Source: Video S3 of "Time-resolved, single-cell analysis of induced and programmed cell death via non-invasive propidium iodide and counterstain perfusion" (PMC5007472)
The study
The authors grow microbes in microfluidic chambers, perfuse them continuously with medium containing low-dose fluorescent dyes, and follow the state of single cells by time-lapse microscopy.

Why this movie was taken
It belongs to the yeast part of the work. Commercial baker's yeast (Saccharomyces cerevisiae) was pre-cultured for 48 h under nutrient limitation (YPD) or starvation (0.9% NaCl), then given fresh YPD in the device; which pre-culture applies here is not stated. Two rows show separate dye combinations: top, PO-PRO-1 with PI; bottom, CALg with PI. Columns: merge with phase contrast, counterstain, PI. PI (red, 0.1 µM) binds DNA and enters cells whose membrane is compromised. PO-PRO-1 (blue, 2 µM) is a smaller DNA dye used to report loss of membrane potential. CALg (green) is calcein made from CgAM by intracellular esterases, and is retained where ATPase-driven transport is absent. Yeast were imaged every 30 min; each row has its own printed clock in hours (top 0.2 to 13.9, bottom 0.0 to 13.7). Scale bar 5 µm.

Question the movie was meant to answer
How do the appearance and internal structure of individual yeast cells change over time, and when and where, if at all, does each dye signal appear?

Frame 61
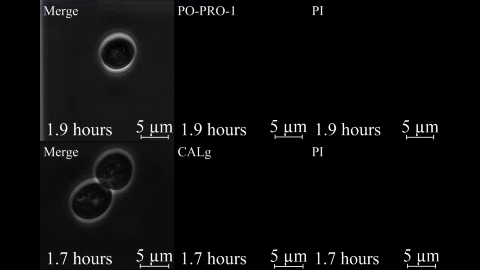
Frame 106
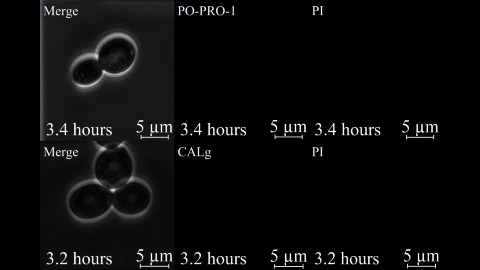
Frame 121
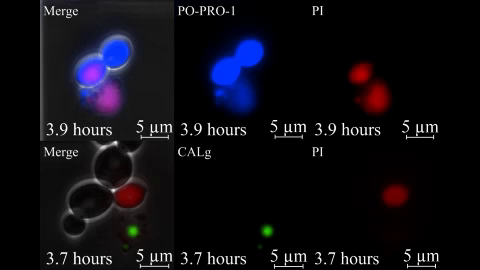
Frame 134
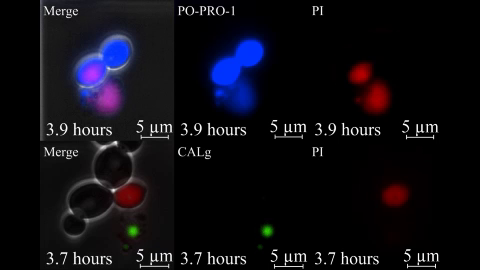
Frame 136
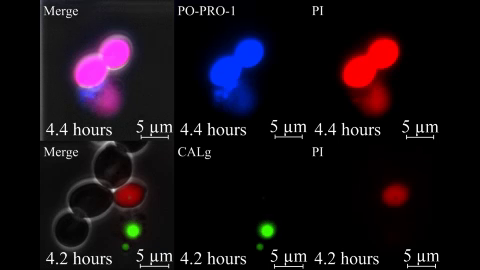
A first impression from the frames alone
Rupture kills both members of the younger upper pair but spares the lower mother, as if a closed septum limits damage. Seen: the upper bud, first visible one time point before 3.4 h, is breached at 3.9 h and its mother fills with PI by 4.4 h. The lower daughter, first visible at 2.2 h, is dead at 3.7 h, while its mother already carries a new bud and stays dye-free to the end. Established: the bud neck is open to cytoplasm until cytokinesis, and a rebudding mother has normally finished the previous division. Inference: the upper neck was still open, so damage and PI passed from bud to mother; the lower septum had closed and isolated the corpse. This also gives a reason for the upper mother's PI delay that needs no separate depolarization step.

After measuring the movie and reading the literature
Bursting bud: one mother collapses, another is spared
In one of two yeast bud ruptures the mother lost about half her volume and died, while in the other, where the daughter was relatively larger, the mother kept her size and went on budding, as expected if cells share contents only until the wall between them closes, which was not itself imaged.

What is missing comes first: no septum marker, no test of cytoplasmic continuity, images only every 30 min, and one rupture of each kind. The mechanism is therefore inferred.

A yeast mother and bud share one cytoplasm until cytokinesis (established). If a bud bursts before that, both should lose pressure; afterwards only the burst cell should. The first reader suggested that the two rows show these two outcomes.

The events are real. The upper bud appears at 2.9 h and both cells are dye-free at 3.4 h. At 3.9 h material lies beside the bud, the bud is PI-positive and the mother reads zero; at 4.4 h both are saturated. In the lower colony the daughter first seen at 2.2 h is dead at 3.7 h, while her mother carries a new bud, stays at background PI and keeps budding about every 1.5 h.

Dye cannot decide whether the neck was open: PO-PRO-1 saturates, and PI falls to the display floor near the neck. Size is more telling. Between 3.4 and 3.9 h the upper mother lost 52% of her volume (46% by a second fit) while PI-negative. The lower daughter lost 53%, her mother 1-3%. One cell dying without rupture in Video S4 kept its outer size. The simplest reading is that the upper mother emptied through her bud and the lower mother was sealed off.

Evidence against is not negligible. The upper bud itself measured only 10% smaller than in its last intact image, perhaps because it grew meanwhile. An aged cell in S4 shrank about 20% with no rupture seen, though that fit is contaminated. Possible bud ages overlap (0.5-1.5 and 1.0-2.0 h), and the rows differ in dyes. In Fig. S10a two similar-sized neighbours die together. A shared death programme or an injury beside the neck remains possible.

None of four other movies repeats the event. Two are compatible: in S5 a zygote dies with its newest bud while three older daughters stay clean; in S6 an attached large daughter outlives its zygote.

The paper, opened with Fig. 5, S9 and S10, already states that the upper pair had not divided terminally and that the daughter, then the mother, took PI. It does not, in what I read, contrast the spared founder or report the collapse. Searches found no direct precedent. The principle is textbook; what is added is one measured case and its counterpart.

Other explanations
1. Simultaneous death programme or depolarisation in mother and bud (the authors' reading), about 15%. For: PO-PRO-1 fills both at 3.9 h; the authors say both lost potential simultaneously; the S4 aged cell shrank about 20% without rupture. Against: a 46-52% collapse of a PI-negative mother alongside extrusion at the bud is not what it predicts, though programmed shrinkage is not excluded.

2. Independent injury of both upper cells, or one injury beside the neck hitting both, about 13%. For: Fig. 5a,c shows neck-localised PI; PI at 3.9 h stops at about the neck; the bud's measured loss is small. Against: PI peaks in the bud centre, and extrusion is seen only beside the bud.

3. Lower founder spared for unrelated reasons (lesion, dye set, pre-culture), about 7%. For: rows differ in dyes and possibly pre-culture. Against: her daughter collapsed by 53%, and a mother with an open neck should at least shrink.

4. Imaging artefact. Rejected for the mother sizes: two fitting rules agree, the overlay-free red channel of the merge gives 22.3k at 3.9 h, and the founder is stable under the same procedure. Dye amounts are unusable because both dyes saturate.

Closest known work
PMC5007472 (source, opened) is the nearest: same cells; reports shared fate of connected pairs and PI in daughter then mother. Left as new: the measured collapse of the mother before her PI, and the contrast with the spared founder.

PMC8703914 (opened, keyword passages): wsc1 diploid yeast and zygotes lyse from wall and membrane failure; same kind of death, but no mother/bud fate split by septum state in those passages.

Not opened, leads from titles and openings only: PMC4951512 (bud-neck cytokinesis review), PMC8471060 (cell integrity pathway and septum assembly), PMC10023807 (septal pore plugging limits cytoplasm loss in filamentous fungi), PMC12975127 and PMC13564130 (laser membrane damage in budding yeast, a method that could test this).

Nine searches returned no report of survival across the neck against septum timing; titles and abstracts only, so absence is weak evidence.

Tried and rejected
PI and PO-PRO-1 gradients as a continuity test: PO-PRO-1 saturated, PI clipped at the floor. Bud age as proof of neck state: windows overlap. First ellipse rule on the S4 necrotic-like cell: unstable, caught internal edges; outer-edge rule used instead. Fig. S10a: two adjacent cells of similar size die together and look shrunken; they are not known to be mother and daughter, but if they were a late pair this would speak against age-dependent protection. S6 upper row: in a mating pair one partner is strongly PI+ from 1.3 h and the other shows no clear PI until about 6.3 h, so either PI passes slowly or the pair was not fused. S6 lower row: the surviving daughter barely grows until after about 3.4 h, and her age is unknown. S5: size of the zygote at death was not measured. S7: no dead pair.

